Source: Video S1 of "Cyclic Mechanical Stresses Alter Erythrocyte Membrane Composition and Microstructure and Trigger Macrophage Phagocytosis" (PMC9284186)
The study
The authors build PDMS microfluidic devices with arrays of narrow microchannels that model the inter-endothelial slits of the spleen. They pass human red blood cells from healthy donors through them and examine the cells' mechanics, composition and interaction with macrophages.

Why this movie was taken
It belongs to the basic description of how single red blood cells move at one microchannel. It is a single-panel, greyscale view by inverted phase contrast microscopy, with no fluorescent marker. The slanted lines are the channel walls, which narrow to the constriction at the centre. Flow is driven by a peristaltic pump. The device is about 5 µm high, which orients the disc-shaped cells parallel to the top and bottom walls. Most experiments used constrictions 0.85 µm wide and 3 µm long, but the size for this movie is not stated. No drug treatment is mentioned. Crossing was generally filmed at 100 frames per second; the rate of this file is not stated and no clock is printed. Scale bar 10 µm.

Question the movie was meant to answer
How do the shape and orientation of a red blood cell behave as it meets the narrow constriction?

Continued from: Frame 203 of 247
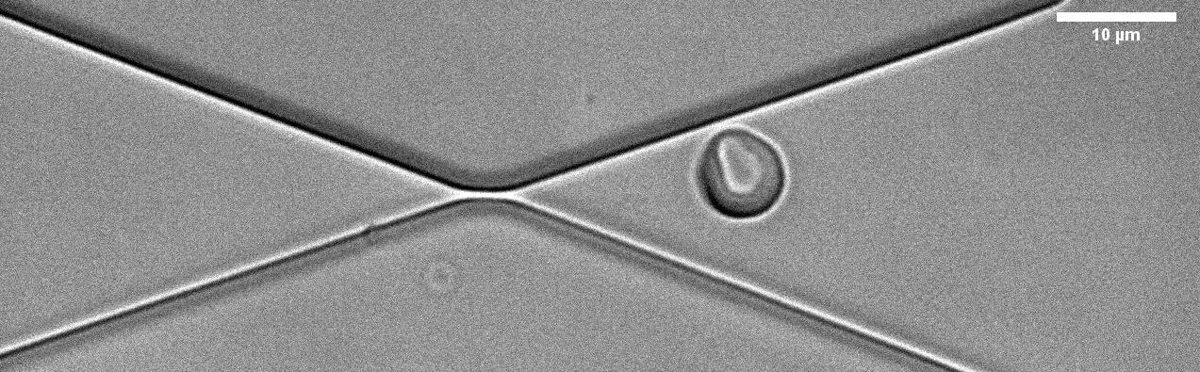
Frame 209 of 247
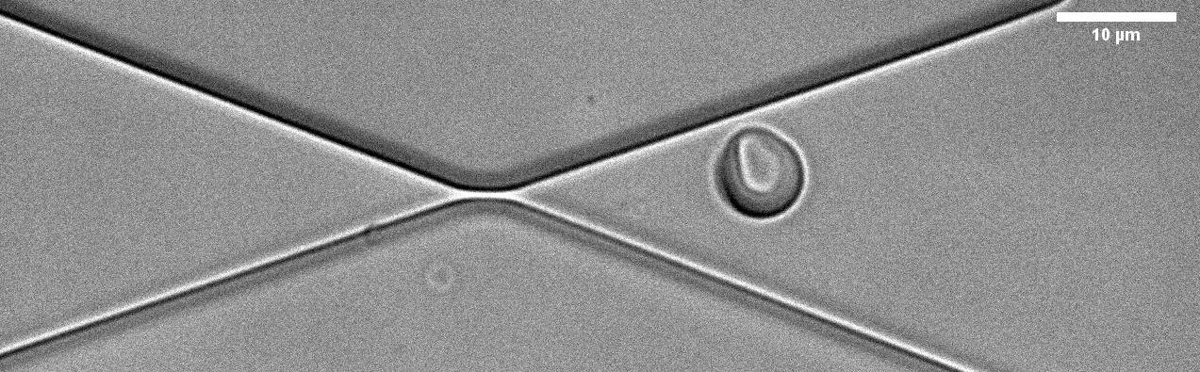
The red cell is pulling clear of the wall while its shape changes only slightly. Flow carries it about 1.6 µm almost straight downstream at a nearly even pace. Because the wall diverges faster than the cell follows, a narrow strip of background starts to open between their bright edges. No tether or lag appears as they part, further evidence against firm adhesion.

The front wall-side flat persists, so the outline, about 7.6 µm across, stays slightly egg-shaped with its wall-side end narrower. If drag in the fluid film alone had drawn that end out, it should round up as contact is lost; slow release of membrane bending and spectrin shear could keep it.

The dimple stays an off-centre teardrop, and the earlier swing of its axis has almost stopped, at only 1–2°. The far-side rim stays broad and dark. Since the asymmetry outlasts close contact, the wall is probably not its only cause; residual uneven thickness or a slight tilt remains possible. The cell stays face-on.

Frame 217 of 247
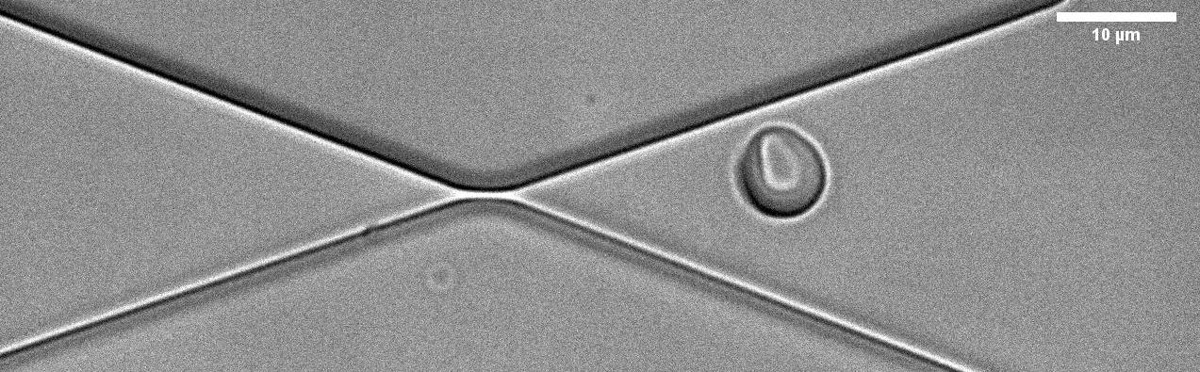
The red cell is now drifting free in the widening funnel, and losing the wall has done little to change its remaining asymmetry. Flow carries it a further 1.8 µm or so, almost straight downstream, while the clear strip between cell and wall widens by roughly half a micrometre. The outline is about 7.7 µm across, still slightly narrower toward the wall, and the dimple remains an off-centre teardrop with no clear turn of its axis.

Because the shape persists as the gap grows, direct wall drag looks a weaker explanation than before. Residual bending or uneven thickness, relaxing too slowly to see over these few frames, or a small stable tilt is now more likely. Phase contrast cannot separate these. The dark rim on one side is not clearly a consequence of the slit: upstream, too, the rim was darker on the rear and on this same side of the channel, by a similar proportion. A lasting tilt, or an asymmetry the cell already had, therefore stays open.

Its advance per frame is slightly lower than before, as expected if the fluid slows in a widening channel.

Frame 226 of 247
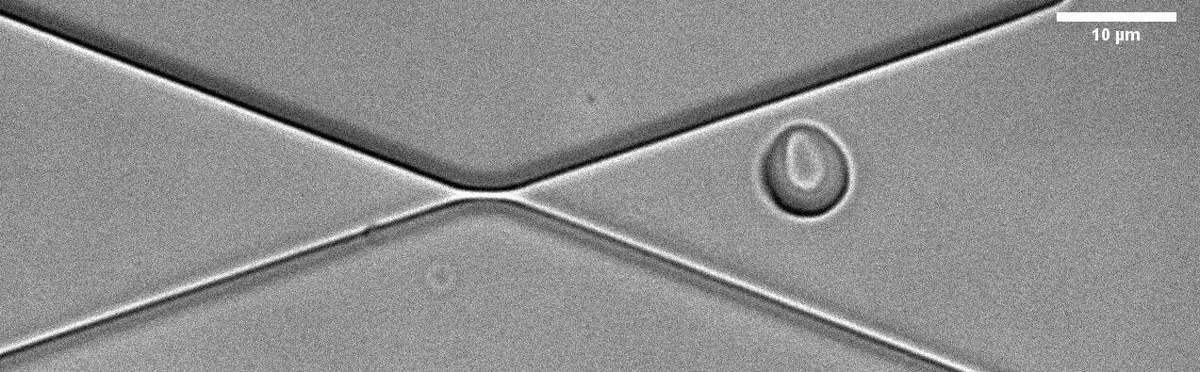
The red cell's outline is almost constant in size, but the cell has started to turn again in the plane. Over the interval the dimple's axis swings about 5–7°, and the faint flat on the front wall-side margin and the rim pattern swing the same way, the wall-side end moving forward. With the wall gap wider by about another 0.6 µm, direct contact cannot be driving this, and shear near that wall should turn a free cell the other way. A slowly changing tilt, or membrane and haemoglobin solution still redistributing beneath it, could produce the swing; flow that spreads sideways in the widening funnel might also pull the slightly elongated cell across the stream, though probably too weakly on its own.

The dimple keeps its area and width but looks more evenly oval as it turns. It remains off-centre, and the rim is still darkest and broadest on the far side from that wall, so uneven thickness or tilt outlasts recovery of the outline. Flow carries the cell about 2 µm, almost straight downstream; this nearly matches the previous interval's pace.

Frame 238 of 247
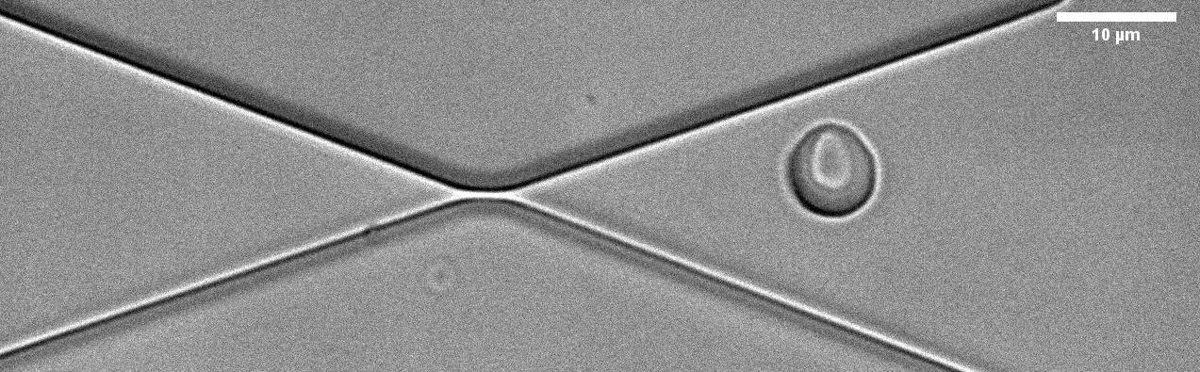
The red cell is carried freely by the flow, face-on and intact, with only slow residual change. Its outline stays slightly egg-shaped, about 7.4 µm along the flow and 7.9 µm across it, while the wall gap widens by roughly another 0.7 µm.

The dimple widens slightly, by about 5%, and its axis creeps a few degrees further in the same sense as before, now lying almost straight across the flow; the rim pattern follows. The cell has thus turned slowly in one direction since its outline first became round, rather than wobbling at random. The swing is too slow to be rolling at a wall, and its sense is opposite to that. Slow membrane relaxation or drifting tilt or focus could account for the dimple. Its off-centre position and the thick, dark far rim persist, so full biconcave symmetry is not restored in view.

The cell advances about 2.2 µm, but unevenly: it slows by roughly a quarter early, then picks up to slightly above its starting pace. A free cell follows its fluid, so pulsing of the peristaltic pump is a likely cause; funnel widening alone would not produce the later speeding.

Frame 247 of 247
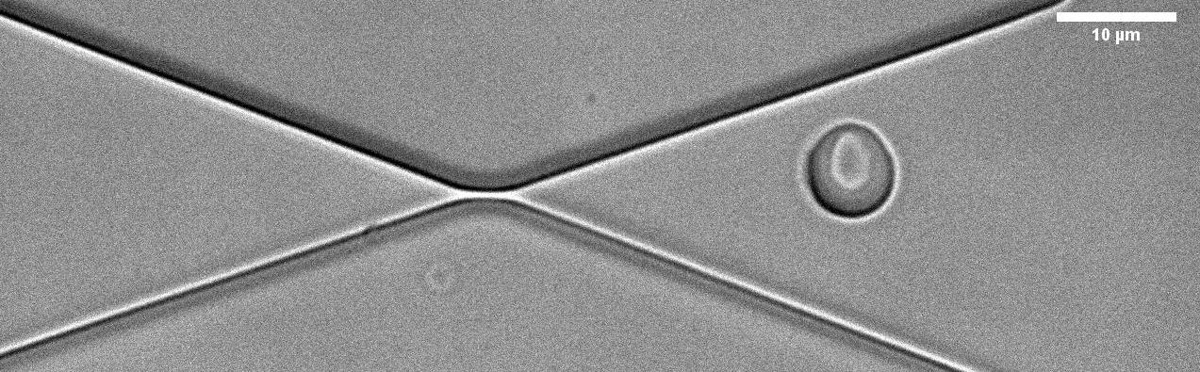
The red cell ends the movie intact, face-on and nearly round, carried freely by the flow with its recovery slow and incomplete. It advances about 1.6 µm, but loses pace through the interval, to roughly half by the end. Coming after the speed-up in my last note, this rise and fall fits pulsing flow from the peristaltic pump better than funnel widening alone.

The slightly egg-shaped outline, the off-centre teardrop dimple pointing toward the nearer wall and the dark far rim all persist. The dimple's axis turns several degrees more and now lies straight across the flow, ending a slow one-way turn of roughly 25–35° since the outline became round. The cell is now about 7.6 µm in mean diameter, within about 5% of its upstream size. Small residual deformation and tilt still cannot be separated.

Across the passage, this cell met the slit as a flat disc, was squeezed into a wedge, probably folded briefly, threaded through as a dumbbell and sprang back within a few cell lengths. It adapted mainly by changing shape, without a visible whole-cell turn on edge. That suggests enough spare membrane and spectrin elasticity for a largely reversible passage, though changes in height went unseen.

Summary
A red blood cell has no motor, so pumped flow carries it, and its spare membrane, elastic spectrin network and fluid haemoglobin let it change shape. No clock is shown; at the study's usual 100 frames per second, the movie would last about 2.5 s.

The cell drifted face-on and nearly round (frames 1–32), bent against one wall (63), then was moulded into a wedge by both (87). Its tip reached the slit by frame 96, when lengthwise streaks suggested folding. It entered slowly (108), straddled the slit as a dumbbell just over 10 µm long (129), transferred most of its contents (143) and freed its tail by 154.

Its front then buckled on one side (167). The buckle smoothed by 182, probably through membrane bending and spectrin elasticity, and the outline was nearly circular by 189–196. The cell then left the wall without visible adhesion and drifted to the end intact, still spreading slightly and turning slowly, with an off-centre dimple.

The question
The movie answers this clearly for shape in the viewing plane, but only partly for orientation. The cell met the constriction face-on, as its dimple shows (frames 1–87). It became a wedge (87–96), threaded through lengthened along the flow as a dumbbell (108–143), then rounded up face-on (175–203). Its long axis followed the slit, and I saw no whole-cell turn on edge. In-plane turning was slow: after the outline became round, the dimple and rim pattern swung only 25–35° in about 50 frames.

The dimple was not readable inside the slit, and height was not imaged, so folding, partial tilt or locally upright membrane there remain possible. In the study's other movie, a more irregular cell shows a lengthwise crease from entry until well after exit, which makes folding here more plausible. Each movie shows one cell, and the slit size is unstated.

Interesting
1. Outline recovers before the interior. The cell was nearly round by 196, about 40 frames after its tail came free. At 100 frames per second that is about 0.4 s, a few times the 100–300 ms relaxation time reported for red cells (PMC7303906). Mean diameter then crept to 7.6 µm, against 8.0 µm upstream, while the dimple stayed off-centre. A one-sided dark rim was already present upstream, so it need not come from the slit. Slow thickness recovery, lost volume or area, tilt or a different height in the chamber could all contribute. Longer tracking with quantitative phase or confocal imaging would separate these.

2. Tip emergence may limit passage. Both ends fell to about a third of their entry speed soon after the tip emerged (about 112–116), then sped up. Moving the broad rear in and a curved tip out may be the main barrier. The free cell later varied by roughly a quarter around its mean pace, probably through pump pulses, so pulsing could contribute. Repeat under constant pressure, varying slit length and membrane stiffness.

3. A late turn opposite to wall rolling. From about 189 the dimple and outline turned together, the end nearer the wall moving forward, and kept turning after contact was lost. Wall drag should do the reverse. Unshearing of the cell or changing tilt may explain it; the turn is measurable, its cause uncertain. Tracking a bead on the membrane would show whether the cell turns or only its shape does.

4. A one-sided buckle heals quickly. The front notch (167) vanished by 182, after one wall contact was lost. Uneven wall drag may cause it, with elasticity undoing it. Test with varied wall coatings, centred cells and spectrin-stiffened cells.

